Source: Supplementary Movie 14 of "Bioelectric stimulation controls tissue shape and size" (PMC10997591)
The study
The authors apply direct-current electric fields to hollow epithelial tissues, mainly cysts of MDCK-II canine kidney cells in gel, film them live, and test how the field affects their size and shape and what role ion transport, cell mechanics and directed migration play.

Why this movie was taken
MDCK domes, grown on a flat 2D substrate, have the opposite orientation to cysts: the basal cell surface faces the enclosed space. The cells express RFP-E-cadherin (shown in white), which marks cell-cell junctions. Single panel: a confocal cross-section (side view, 40x objective, 1 µm slices), 10 min per frame, 0 to 170 min. Printed labels give time and field state: "Field OFF" at the start, later "9mA Field -->", directed to the right. Scale bar 25 µm. The main text groups this movie with domes given the PI3K inhibitor LY294002 (25 µM) to suppress field-directed migration; the movie's own caption does not mention the drug, so treatment is likely but not certain.

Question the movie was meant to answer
Does the cross-sectional shape or height of the dome change when the field is applied, and how do the cells in and around it behave?

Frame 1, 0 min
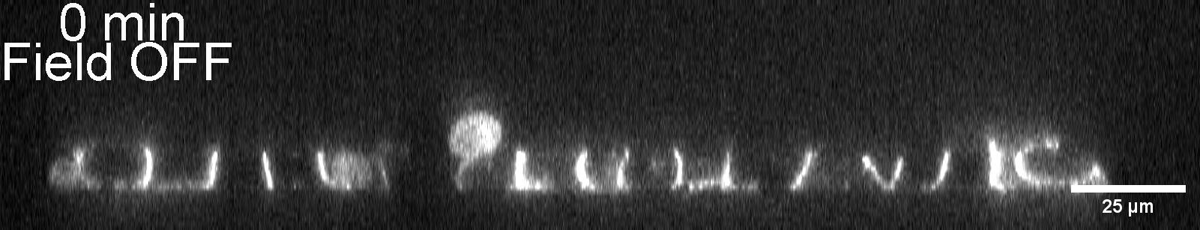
This MDCK-II epithelium is a sheet one cell thick, with apical surfaces facing the medium above and basal surfaces facing the substrate. In such sheets, Na⁺/K⁺-ATPase on the basolateral membrane powers salt transport from apical to basal, and water follows. Tight junctions limit backflow, so fluid can collect beneath weakly attached cells and lift them into a dome, while E-cadherin junctions hold the stretched sheet together. The experiment asks whether a field along the sheet alters that balance of pumping, leak, adhesion and tension. If LY294002 is present, as is likely but not certain, PI3K-dependent directed migration should be suppressed, making shape changes easier to attribute to other causes.

With the field off, the sheet is essentially flat. RFP-E-cadherin marks lateral contacts as upright or slanted walls roughly 8-10 µm tall, and their bases share one level, with no clear fluid-filled space below. Any dome is therefore collapsed, not yet inflated, or outside this section. Near the middle, a rounded, brightly labelled cell about 12 µm across sits above the layer on a thin stalk, beside a stretch with little junction signal. It is probably being extruded or dying, though a rounded mitotic cell cannot be excluded from one frame.

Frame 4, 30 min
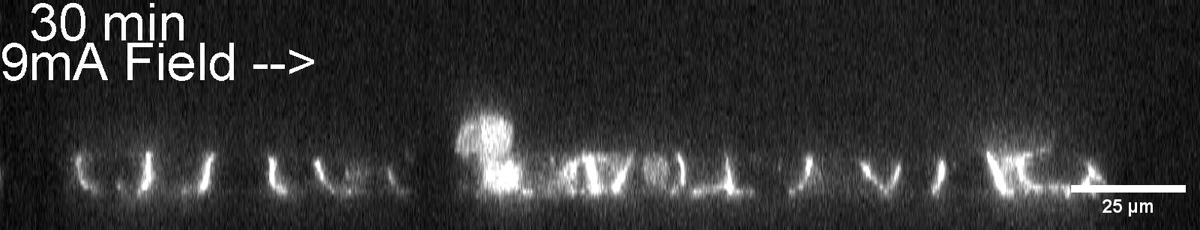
The sheet stays flat through the last field-off frames and the first frame labelled field on, so fluid is not visibly lifting it. Most lateral E-cadherin walls keep their height, move by at most 2-3 µm, and have bases on the same level. That one field-on frame is too early to exclude a slower response in transport or tension.

The main change is local. The rounded cell stays perched above the layer without dividing, which favours extrusion or death over mitosis but does not settle it. Between 20 and 30 min the upright wall beside it is replaced by a compact, bright mass directly beneath it. Neighbours may be contracting and closing under the expelled cell, as in other MDCK extrusions, or a second cell may be rounding up. Nearby, one thickened contact resolves into two walls, suggesting neighbour rearrangement, though cells entering the section could look similar. The timing matches field onset, but a change at one already disturbed site cannot be attributed to the field.

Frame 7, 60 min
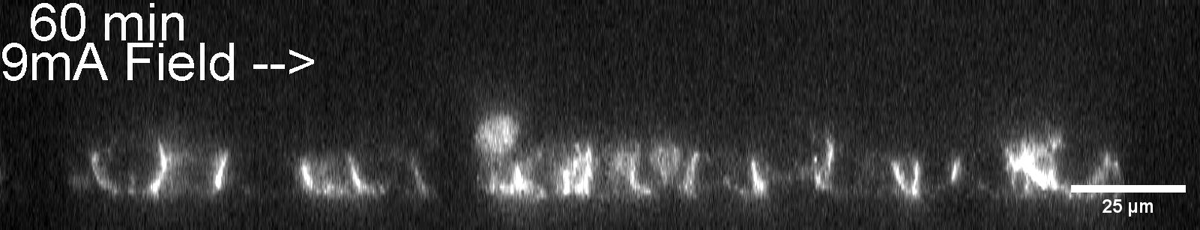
The sheet is now moving along the field. Lateral E-cadherin walls from one end of the section to the other shift toward the cathode side by about 3-7 µm in 30 min, more than before. The shift varies between neighbours and the perched cell moves only about 2 µm, so stage drift alone would not explain it. MDCK sheets are known to migrate cathodally. If LY294002 is present, some directed movement probably remains.

Most cells stay flat, but right of centre the layer may be starting to lift. At 50 min a faint membrane arches over a dark gap, and by 60 min a nearby wall stands a few micrometres higher, with its base slightly raised. This could be early fluid collecting beneath the cells, or a dome edge entering the section.

Beneath the perched cell, the compact mass spreads into low, peaked contacts, favouring resealing by neighbours over a second rounding cell. The perched cell looks smaller at 60 min, through shrinkage or leaving the section.

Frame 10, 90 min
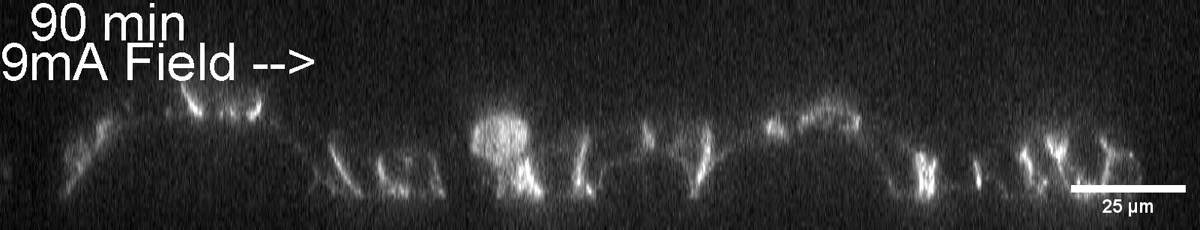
The epithelium is now inflating. Fluid is collecting under its basal side and peeling it off the substrate into domes. Two open beneath crowns with intact E-cadherin contacts: by 90 min the left one is about 60 µm wide, its underside rising from roughly 7 µm at 70 min to 18 µm, and the right one is about 43 µm wide and 15 µm high. A smaller blister joins them by 90 min. Cells between the cavities stay anchored, flanks thin, and crown walls splay outward, as expected when pressure bends and stretches a sealed sheet.

Net apical-to-basal salt and water transport probably exceeds leak, with weakened adhesion perhaps helping. Clear lifting starts about 40 min after field onset, but spontaneous doming cannot be excluded. Cathodal drift is now uneven, largest beside the left dome, where expansion may also push cells, so migration alone explains the lifting poorly.

The perched cell is again about 12 µm wide, so its earlier apparent shrinkage was probably a section effect.

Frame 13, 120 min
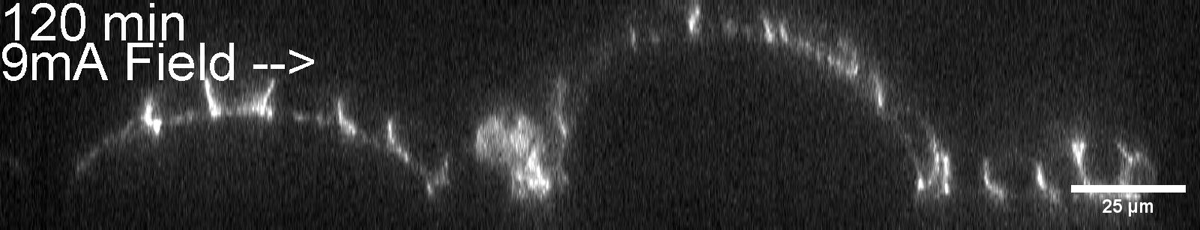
The domes are inflating further, by fusion and by peeling. Between 90 and 100 min the anchored cells between the small blister and the right dome lose their footing. Their tall E-cadherin wall lifts from the substrate to the crown, leaving one cavity that rises from about 24 µm at 100 min to 35 µm at 120 min, and reaches about 78 µm wide. Its feet spread both with and against the field, so outward fluid pressure explains this better than cathodal migration.

The left dome stays near 18 µm high but widens to about 78 µm as cells on its cathodal flank detach. Once adhesion yields there, incoming fluid probably goes into width rather than height. Its anodal foot meets the substrate until 110 min, but by 120 min the labelled roof there stops about 4 µm above it, so that foot has probably left the section or lies under a dim cell.

Elsewhere both roofs remain continuous despite stretching, and the enclosed section area grows about 2.4-fold in 30 min, so transport probably still exceeds leak. The last 10 min of rise is slower; in MDCK-II sheets pumping weakens as basal pressure builds [PMC9050750], which could contribute. The perched cell, wedged between the domes, becomes irregular and lobed, consistent with dying or being squeezed. Flat cells beyond the right dome remain anchored.

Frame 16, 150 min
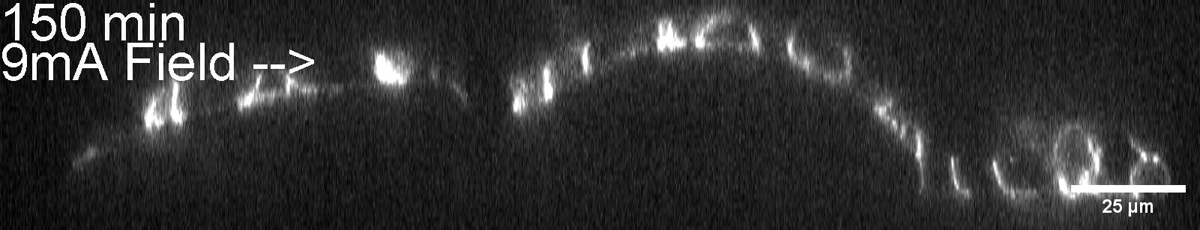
The two domes appear to fuse into one fluid space. At 140 min thin, stretched cells still run down to the substrate on either side of the perched cell. By 150 min both legs have lifted, opening a continuous basal cavity at least 185 µm wide; its labelled anodal edge ends about 5 µm above the substrate, so the foot on that side is not seen. Upward pull from the two roofs probably overcame the last adhesion between the domes.

The right underside peaks near 38 µm at 130 min, then sinks to about 32 µm, while the left roof rises from 17 to about 24 µm, highest beside the junction. From 130 to 140 min the right section area falls about 7%, the left grows by about a fifth, and their sum hardly changes. Fluid redistributing between them explains this better than general leak. The fall begins before the legs lift, so the cavities may already have connected out of plane. Some crown cells look thicker, consistent with easing stretch.

The perched cell has left the section, perhaps shed. The roughly 10 µm unlabelled gap lies between the two lifted legs, where little signal had separated the same contacts beforehand, so a dim cell is possible; it could also be a breach, but the roofs remain raised. The cathodal foot barely moves, while cells beyond it become rounder and taller, possibly from crowding.

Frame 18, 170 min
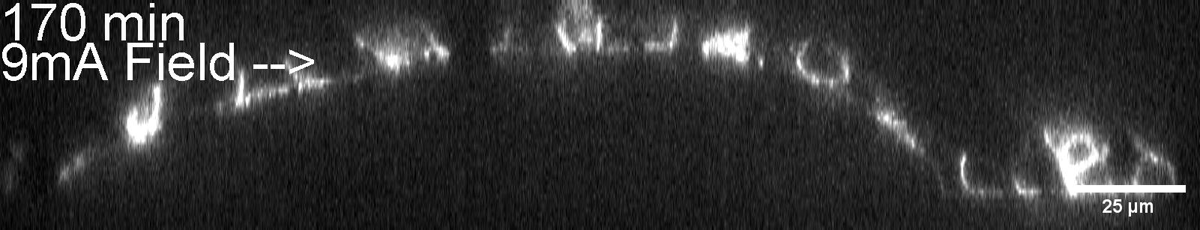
The merged domes are relaxing into one broad vault at least 195 µm wide. The low roof where they met rises from about 18 µm to 27 µm by 160 min, then more slowly to 31 µm, while the crown stays near 32 µm. As fluid pressure equalises across a connected cavity, tension would pull the crease flat, which strengthens the case for fusion.

The cathodal foot advances about 5 µm with the field. On the anodal side the flank cells move about 4-5 µm against it, and the labelled edge slides outward about 3 µm and down from about 5 to 2 µm above the substrate; the foot itself is not seen. The section area still grows by roughly 8-10%. Outward spread on both sides fits fluid gain better than cathodal migration, with peeling clear only at the cathodal foot. Along the former crease the two walls nearest the gap part from about 6 to 14 µm, while the next pair keeps its spacing, so stretch or cell entry is local there.

The roughly 10 µm gap stays open, but its edges rise together and the vault gains area rather than sagging, so a thin, weakly labelled cell is likelier than a leaking breach. Beyond the cathodal foot, cells remain anchored and crowded. Without a field-off control, the sequence shows doming under the field, not that the field caused it.

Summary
MDCK-II sheets like this pump salt and water from the apical to the basal side [PMC9050750]. Tight junctions limit backflow, so trapped fluid can push the sheet off its substrate. Here the sheet was flat with the field off and for about 40 min after it came on at about 30 min, apart from a first hint of lifting. By 60 min, cells had shifted cathodally by 3-7 µm. From 70 min, basal cavities opened into two domes, 18 and 15 µm high at 90 min. The right one absorbed a smaller blister by 100 min and peaked near 38 µm at 130 min, then sank as the left one rose with little change in their summed section area. By 150 min the last anchored cells between the domes had lifted, and the fused cavity relaxed into a vault at least 195 µm wide and 32 µm high at 170 min. The roof held throughout and the section area kept growing, so fluid entry probably exceeded leak, while adhesion set where the vault could spread.

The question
Yes, cross-sectional shape and height change greatly after the field comes on. The sheet is flat at 0 and essentially flat at 60 min, domed at 90 min, and one vault at 150-170 min. Cells first drift cathodally, then roof cells stretch and splay, flank cells peel off, and cells beyond the cathodal foot stay attached but crowd. Their drift falls to about 2 µm per 30 min by 120-150 min. Outward spread both ways favours fluid pressure over migration. In the companion movie of untreated domes, field-off domes persist, then deflate under the field as cells migrate up to about 13 µm per 30 min, and re-form once it stops. In the LY294002 dome movie, domes grow within 10 min of the field with little migration. Inflation with slow drift here therefore resembles the drug-treated case, although the early cathodal shift differs from a sheet given 50 µM drug, which drifted anodally. The answer is still partial. This is one section of one tissue, without its own unstimulated control or recovery period, and drug treatment is uncertain. The layer started flat, so the movie shows domes forming, not an established dome responding, and by itself cannot separate field-driven from spontaneous inflation.

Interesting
First, the unlabelled gap in the final roof sits where a low-signal stretch lay beside the perched cell from 0 min, and the vault keeps gaining area while it is open. It may be a thin or poorly expressing cell rather than a hole (moderate confidence). A membrane dye and a dextran leak assay would tell.

Second, fusion may relieve stretch. At 120 min the right dome's roof is about 57% longer than its base, but over the whole two-dome span the sheet exceeds its base by only about 29%. After fusion the excess falls to about 8-13%. Peeling could protect junctions from tearing (moderate for geometry, low for function, since cells may cross the section and peeling adds cells to the roof). Three-dimensional cell-area tracking or a tension sensor could test this.

Third, cells beyond the cathodal foot resist peeling and become rounder and taller, some with ring-like E-cadherin outlines. Stronger adhesion, or compression by the advancing foot, could explain it (low confidence). Traction-force imaging, focal-adhesion markers and field reversal would help: a field-dependent effect should switch sides.

